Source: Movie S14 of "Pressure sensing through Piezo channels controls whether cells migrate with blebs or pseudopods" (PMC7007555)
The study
The authors use a "cell squasher", a plunger pressing on an agarose overlay, to put defined uniaxial loads on Dictyostelium amoebae chemotaxing towards cyclic AMP between glass and agarose, and ask how the cells sense load and how it affects the way they move.

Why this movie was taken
It tests a second, separate knockout strain (HM1813) of pzoA, the only Dictyostelium gene for the Piezo stretch-operated channel. Single panel, green fluorescence. The green is most likely a GFP reporter for F-actin, though this is not stated for this file. The load is probably 400 Pa under 0.5% agarose, as in most of the experiments; the frames do not mark whether or when load is applied. The printed clock runs from 00:00 to 01:41, apparently min:s, about 1 s per frame. Scale bar 10 µm.

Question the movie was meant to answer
What kinds of projections do cells of this mutant strain make, and how do they move, in the loading experiment?

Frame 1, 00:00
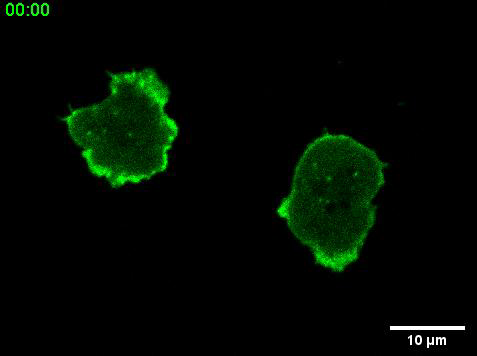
Two Dictyostelium amoebae lacking the Piezo channel PzoA sit between glass and agarose, and they appear to be pushing out their edges mainly by actin polymerisation. These cells have two ways of advancing. In pseudopods, Arp2/3-branched F-actin pushes the membrane forward; in blebs, myosin II-driven pressure tears the membrane off the cortex, so a smooth, initially actin-poor bulge balloons out within about a second and leaves an arc of old cortex behind. In wild-type cells, load is known to shift movement towards blebs, and Piezo, a stretch-operated cation channel that can admit calcium, is the candidate load sensor. The question is whether cells without it still make that switch.

Assuming the reporter marks F-actin, one cell carries several ruffled, actin-filled lobes around much of its perimeter, with fine filopodium-like spikes, so no single front dominates. Its neighbour has a thin, smooth cortex, an actin-rich cap at one narrow end and a small actin-rich bump on its flank; the cap is probably a pseudopod, but a still cannot separate front from rear. Small internal puncta are probably endocytic actin patches. Neither cell shows a clear actin-poor bulge with an arc behind it, though blebs are brief and whether load is already on is unknown.

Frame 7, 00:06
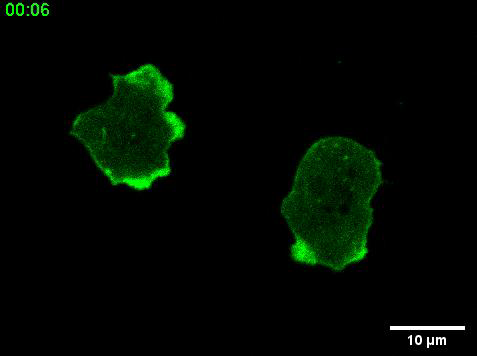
Both PzoA-lacking cells are redistributing polymerised actin among competing protrusions, still advancing by pseudopods rather than blebs. In the many-lobed cell, F-actin concentrates in the upper lobe, the flank lobe facing its neighbour and a patch on the lower edge, while the opposite side smooths, loses its spikes and draws in slightly. The flank lobe advances about 1 µm in 6 s, staying actin-filled throughout, which fits Arp2/3-driven growth and is far slower than a typical bleb.

In the neighbour, the cap at the narrow end splits: its centre loses F-actin while both corners gain it, and one corner swells into a dense new lobe. Such splitting is common in Dictyostelium pseudopods. The rounded end creeps inward, supporting the narrow end as the front. The flank bump loses its F-actin within about 3 s but does not balloon, so this is probably a stalled protrusion disassembling, not a bleb. Whether load is on remains unknown.

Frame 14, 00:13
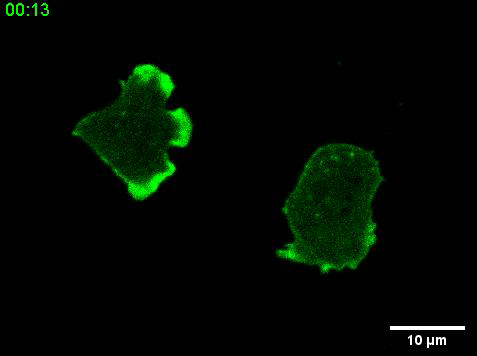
The PzoA-lacking cells continue to move by pseudopods, and the many-lobed one is now polarising, with several fronts on one side and a rear opposite. Its flank lobe spreads into a broad, blunt-faced pseudopod, advancing about 1 µm in 7 s with F-actin throughout. The lower lobe pushes out slightly further while its actin-poor outer side draws in, leaving a straight edge that tapers to a pointed tail. Myosin II probably contracts this rear, though it is not labelled. The upper lobe mainly condenses its F-actin without advancing, so the fronts are still competing.

In the neighbour, the dense corner lobe thins into a narrow, spiky projection reaching about 2 µm outward, while F-actin at the other corner spreads up the flank with new short spikes. The rounded end draws in nearly 1 µm, strengthening its reading as the rear, where puncta, perhaps endocytic or adhesion-related, become more obvious. Neither cell shows a recognisable bleb, but with load timing unknown this does not yet test Piezo's role.

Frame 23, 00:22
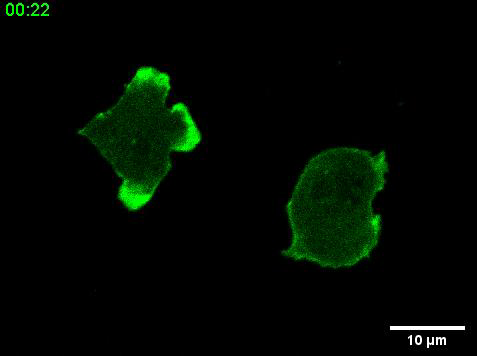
The PzoA-lacking cells keep extending by actin-filled pseudopods, but neither has settled on one front. In the many-lobed cell, the flank pseudopod advances about 1 µm in 9 s while its F-actin narrows to a band behind the leading face. This suggests that filaments assemble at the membrane and disassemble behind it. The lower lobe extends about 1.5 µm, as F-actin beside it disappears and the small neighbouring corner is absorbed into a straight edge. The upper lobe loses F-actin from one corner and retreats slightly. The tail draws in almost 1 µm, probably by myosin II contraction.

The neighbour abandons its spiky projection, which shortens and dims, and its former front smooths. From about 00:16 a new F-actin-containing lobe grows beside the rounded end, becoming spiky by 00:22. This weakens my earlier reading of that end as a fixed rear. The lobe's gradual growth favours a pseudopod over a bleb. Whether load is on remains unknown.

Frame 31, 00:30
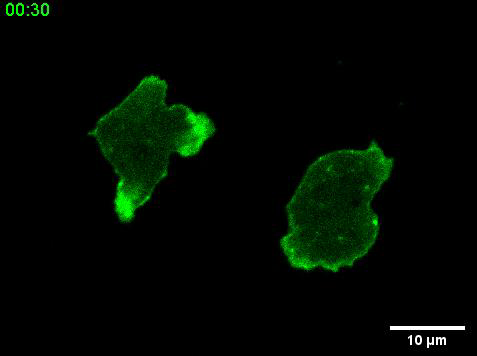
The PzoA-lacking cells are still choosing among pseudopods, and the many-lobed cell is dropping one of its three. Its upper lobe loses most of its F-actin progressively between about 00:24 and 00:30, and retreats roughly 1.5 µm over the interval as the tail draws in by a similar amount. The flank and lower lobes each extend about 2 µm in 8 s and stay actin-filled. The flank lobe's upper shoulder sheds F-actin down to a thin cortex without ballooning, so this is probably local disassembly rather than a bleb. The lower lobe narrows to a dense tip. As the upper lobe fades, polymerisation machinery may be concentrating at the survivors.

In the neighbour, the corner I called abandoned is rebuilt from about 00:23 as a broad, ruffled, actin-rich lobe, so it had only stalled. The opposite lobe, beside the rounded end, also advances about 1.5 µm and sprouts spikes, while the flank's F-actin patch shrinks to a spot. With two opposing fronts, this cell makes little net progress. Neither cell shows a clear bleb, but load timing remains unknown.

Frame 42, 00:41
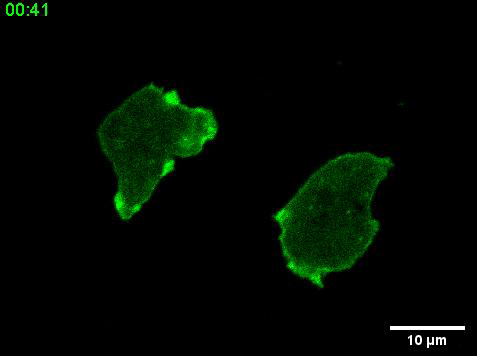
The PzoA-lacking cells are starting new actin-filled projections as older ones stall. In the many-lobed cell, the flank pseudopod shifts its F-actin to one corner by 00:34 and then along its shoulder, advancing less than 1 µm as its interior signal fades. The lower lobe stops, its dense tip dispersing to the edges. Compact bumps appear on both sides of the flank pseudopod's base, one from about 00:37 and the other by 00:39. Pseudopod flanks are a favoured bleb site in wild-type Dictyostelium, but both bumps look F-actin-dense as they emerge, with no arc behind, which favours local polymerisation. The upper lobe and tail each retreat about 1 µm.

The neighbour is resolving the contest between its two opposing lobes. The lobe beside the originally rounded end dims, tapers and draws back nearly 2 µm, and the adjoining shoulder also draws in. At the rebuilt corner, F-actin gathers into a dense bump and then a spike more than 2 µm long, while a new projection extends about 2 µm from the nearby flank. The end I first read as the front is therefore winning, and the rounded end is probably becoming the rear after all. Load timing remains unknown.

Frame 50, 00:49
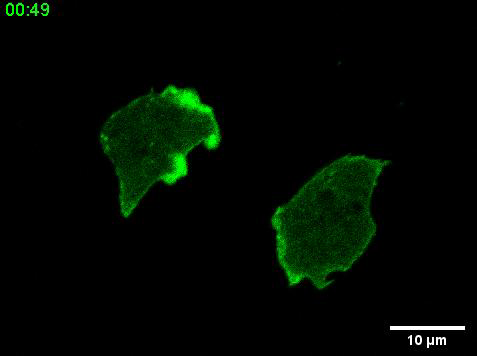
The many-lobed PzoA-lacking cell is turning its two new bumps into working fronts while dismantling an older one. The bump below the flank pseudopod swells outward by nearly 2 µm in 8 s and stays F-actin-dense throughout, strengthening the case for Arp2/3-driven growth over blebbing. The upper bump joins F-actin spreading along the pseudopod's shoulder, and by about 00:45 they form a continuous band that fills the notch between them. The pseudopod's underside flattens as its remaining F-actin compacts at one corner. The lower lobe loses its dense tip by about 00:44 and narrows to a thin-edged point, so the former front is probably becoming a tail.

In the neighbour, F-actin spreads along the side facing the first cell, which advances nearly 1 µm, while one corner extends further. The spike beside it dims and curls. At the opposite end, the abandoned lobe is now a thin corner that draws in slightly and leaves a fine process, probably a retraction fibre. This supports that end, which I first read as the rear, returning to that role. Neither cell shows a clear bleb, and load timing remains unknown.

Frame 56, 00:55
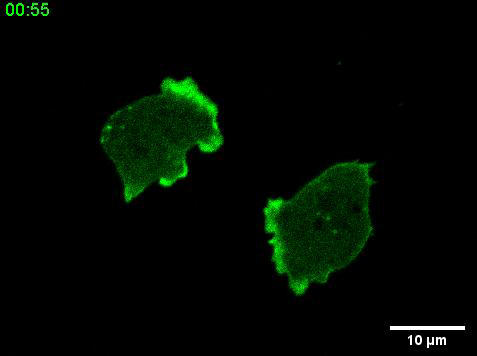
The neighbour is settling on one polarity: the PzoA-lacking cell switches on actin assembly along the whole side facing the first cell, while the opposite end, where its rival lobe was abandoned, retracts as a rear. F-actin brightens on the facing side from 00:50 and the edge breaks into ruffles and short spikes, advancing about 1.5 µm in 6 s. The adjacent lower corner swells into an actin-filled lobe as the curled spike shrinks away. The rear retracts about 2 µm, probably by myosin II contraction. Puncta appear near the cell centre from about 00:53, possibly endocytic patches or ventral actin foci.

In the many-lobed cell, the shoulder band pushes out about 1.5 µm and the corner of the flank pseudopod broadens. The bump below it loses interior F-actin from about 00:53, leaving a thin rim and one dense corner, so the front I called working was short-lived. Its outline does not balloon, which favours disassembly over a bleb. The former lower lobe retracts about 2 µm, confirming it as a tail.

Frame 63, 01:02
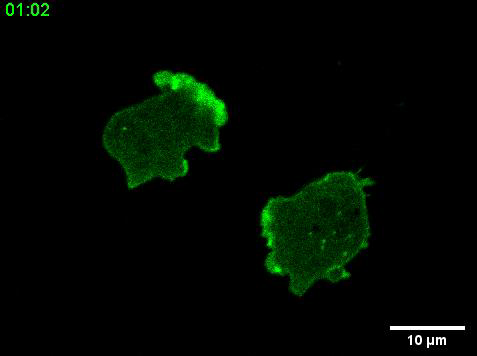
The neighbour now makes the first convincing bleb candidate, suggesting that a PzoA-lacking cell can still bleb. Beside its lower lobe, a dim, rounded bulge about 2 µm wide appears between 00:58 and 01:00. By 01:01 it has an F-actin rim, with an arc, probably the old cortex, still crossing its base. This order fits membrane detaching under myosin II-driven pressure and then rebuilding a cortex, although a small ruffle or macropinocytic cup could also look ring-like. One event cannot show a normal response to load, whose timing remains unknown. Elsewhere, the facing edge loses F-actin except in patches, the lower lobe dims, puncta multiply, and the far end retracts over 1 µm, leaving fine processes.

The many-lobed cell is consolidating one front. Its shoulder band thickens and advances 1–1.5 µm at both ends, while the flank pseudopod's corner and the bump below shed F-actin. The tail retracts nearly 2 µm. Competition for actin regulators could explain this selection.

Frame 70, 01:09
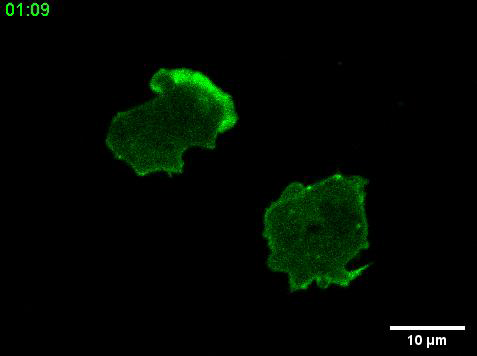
The neighbour now makes a clearer bleb, so this PzoA-lacking cell can probably still drive pressure-based protrusion. Within one second, between 01:04 and 01:05, a dim, smooth bulge about 3 µm wide projects 1.5 µm from the shoulder beside its facing edge. This is about three times a typical one-second advance in this cell. An F-actin arc persists along the former boundary, as expected when membrane detaches from cortex. The bulge then barely expands behind a thin rim, and the arc fades. A smaller rounded bulge, about 1 µm deep, appears near the lower lobe at 01:07, also dim and in one step. The earlier ring-like candidate merges with the body by about 01:06, while the F-actin patch beside it grows into a spike, so a bleb and an actin-driven projection can arise side by side. The facing edge has lost its patches, so its front was short-lived. Any link between that loss and blebbing is a guess, and load timing is unknown.

The many-lobed cell keeps one actin-driven front: its band becomes continuous and advances about 1 µm towards the flank, while the tail retracts about 2 µm. The band's opposite end gradually hollows into an F-actin-rimmed loop, possibly a macropinocytic cup rather than a bleb.

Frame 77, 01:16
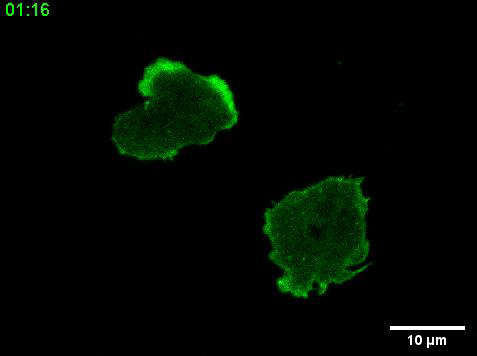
The neighbour now makes another abrupt bleb candidate, strengthening the case that a PzoA-lacking cell can still use pressure. Between 01:09 and 01:10 a dim bulge 3–4 µm long and about 1 µm deep fills the flank beside the spike, with an F-actin arc, probably old cortex, across its base. Its interior is at first dimmer than the cell body. It then barely grows while its outer rim brightens over the next 2–3 s, as expected once a new cortex forms. The earlier shoulder bleb loses its remaining F-actin spot and flattens into the outline. Actin-driven protrusion continues nearby: from about 01:10 the lower corner fills with F-actin and swells into a ruffled lobe, so both modes coexist. Load timing remains unknown.

The many-lobed cell splits the front I described as single. F-actin disappears from the middle of its band by about 01:15, while the far end advances roughly 1.5 µm and the flank end stays dense. The far end's loop opens into a broad pseudopod, weakening my macropinocytic-cup reading. The rear's lower edge retracts about 2 µm and smooths, probably by myosin II contraction.

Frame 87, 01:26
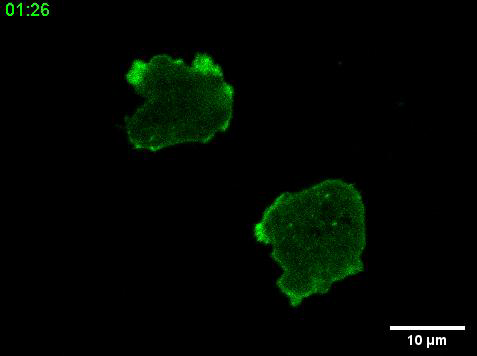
The many-lobed PzoA-lacking cell splits its front again, moving F-actin assembly into two separate corners. From about 01:18 a dense bump grows at the upper corner of the flank domain, reaching nearly 3 µm by 01:26, while the face it grew from dims to patches. In the far pseudopod, F-actin gathers in one lobe that advances over 1 µm. Its middle drops to a thin rim by 01:26 without ballooning, so disassembly fits better than a bleb. The tail retracts about 2 µm, leaving fine processes, probably retraction fibres.

The neighbour makes no clear new bleb. The arc behind its last bulge fades by about 01:21 and the nearby spike disappears, consistent with old cortex disassembling as the bleb joins the body. The end away from the first cell smooths and puncta multiply, while a compact F-actin bump advances over 1 µm on the facing side and the lower lobe dims. Blebbing thus looks intermittent here, with actin-driven protrusion still dominant; load timing remains unknown.

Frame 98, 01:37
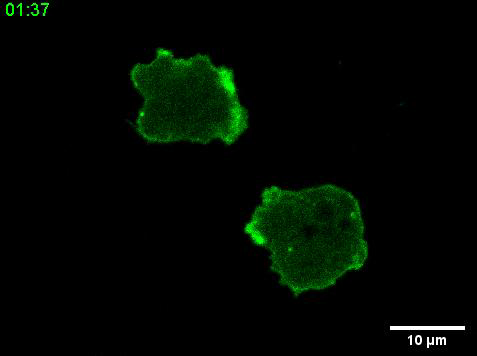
The many-lobed PzoA-lacking cell switches fronts again, rebuilding actin assembly on the face towards its neighbour that had dimmed to patches. From 01:28 one patch there thickens into a dense band. A second, rounded lobe appears lower on the face by 01:32, dim at first, and fills with F-actin by about 01:34, carrying the face forward 2–2.5 µm. Its abrupt start could include a small bleb, but its smaller steps and the early F-actin filling favour a pseudopod. Both former corner lobes dim to thin edges by about 01:35, and the tail retracts nearly 2 µm. This again fits competition for shared actin regulators.

The neighbour blebs again while its front is rich in F-actin. On the side away from the first cell, a dim bulge about 1 µm deep appears within one second at 01:34, filling a notch in the edge. A strong F-actin arc stays across its base and a rim forms by 01:35, the same order as in its earlier blebs. Meanwhile its compact bump spreads into a ruffled pseudopod from 01:28 before its F-actin condenses at one corner. A separate, F-actin-edged lobe rises above it by 01:37, while the lower lobe is absorbed. Load timing remains unknown.

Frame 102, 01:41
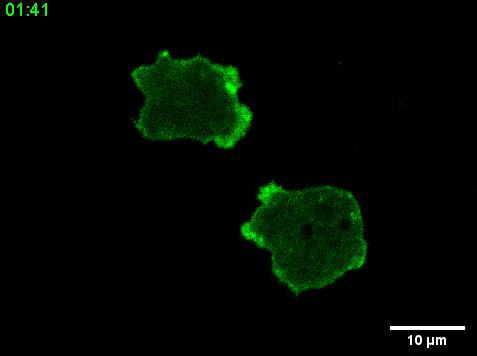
Both PzoA-lacking cells end the movie still moving mainly by actin-filled pseudopods, with paired fronts on the sides facing each other. In the many-lobed cell, the rounded lower lobe advances another 0.6 µm or so in 4 s and stays F-actin-dense, strengthening its reading as a pseudopod. Its F-actin narrows to a band along the leading edge. The band above it spreads into a broader lobe, leaving a dense spot near its base and a notch between the two fronts.

In the neighbour, the upper lobe fills with F-actin and becomes ruffled and spiky, while the compact corner extends about 0.7 µm. The bleb on the opposite side does not grow; its rim stays, and F-actin gathers at one corner of it, consistent with a healing cortex.

Across the movie, the few convincing blebs all came from the neighbour, so losing PzoA probably leaves blebbing possible. Neither cell jumps, blurs or suddenly changes area, as might be expected when a plunger comes down, so the load probably stays constant throughout, whether on or off. If it was on, pseudopod dominance would fit an impaired switch, but no wild-type control is visible here.

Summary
The two PzoA-lacking amoebae move by repeatedly starting, splitting and dismantling actin-filled projections. If the reporter marks F-actin, as is likely, filaments assemble at leading edges and clear within seconds when a front stalls, while a thin-cortexed rear draws in, probably through myosin II contraction.

The many-lobed cell begins with F-actin around much of its edge. By 00:22 it has three pseudopods. It drops the upper one by about 00:30, then the lower one, which becomes a tail by 00:55. A front on its flank then splits and re-forms, with two lobes leading at 01:41. Its body shifts about 9.5 µm overall, along a path that bends one way and then back.

The neighbour is slower, shifting roughly 6 µm, but about as persistent. It grows opposing lobes by 00:30, then abandons the one beside its rounded end, so its original narrow-end side wins and that end retracts as the rear. F-actin assembles along the side facing the first cell by 00:55, then mostly fades by 01:09. Brief bleb-like bulges appear between 01:00 and 01:10 and again at 01:34, while pseudopods return to lead on the facing side.

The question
Partly answered. These mutant cells project mostly actin-filled, often ruffled or spiky pseudopods, clear at 00:22, 00:55 and 01:41. They move by switching among several fronts. A few bleb candidates appear, all in the neighbour, at 01:00, 01:05, 01:07, 01:10 and 01:34. In each, a dim bulge steps out about 0.9–1.5 µm within one second; at the larger ones an F-actin arc stays behind. The many-lobed cell never advanced more than about 0.7 µm in a second. Blebbing therefore probably remains possible without PzoA. Pseudopod dominance fits an impaired switch to blebs if load was on. Load is unmarked; nothing suggests that it changed during the clip, so it was probably constant, on or off. There is no wild-type control and only two cells are shown, so the movie cannot establish that defect.

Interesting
The neighbour's blebs arise on thin-cortexed shoulders, flanks and lower edge rather than within its F-actin-rich fronts. Most come as the facing edge loses F-actin, but the first precedes most of that loss and the last occurs while that edge is actin-rich, so a fading front does not seem to be required. A weaker cortex or inward-curving membrane could favour these sites. Confidence is low, from five events in one cell. Imaging F-actin with a membrane marker and myosin II in many cells, with mild Arp2/3 inhibition, would test it.

The cells shift in nearly opposite directions, and both have fronts facing each other at 01:41. A weak shared gradient, poor directional sensing or attraction between the cells could explain this. The divergence is fairly certain; its cause is not. Tracking many wild-type and mutant cells in a measured cAMP gradient, with and without neighbours, would separate these.

Fronts often grow as others fade, and stalled sites can be reused, as at the neighbour's corner rebuilt from 00:23. Competition for shared actin regulators, perhaps with local memory, is plausible; confidence is moderate for the pattern and low for the mechanism. Imaging SCAR/WAVE and active Ras with F-actin, and activating Rac locally by light, would test it.

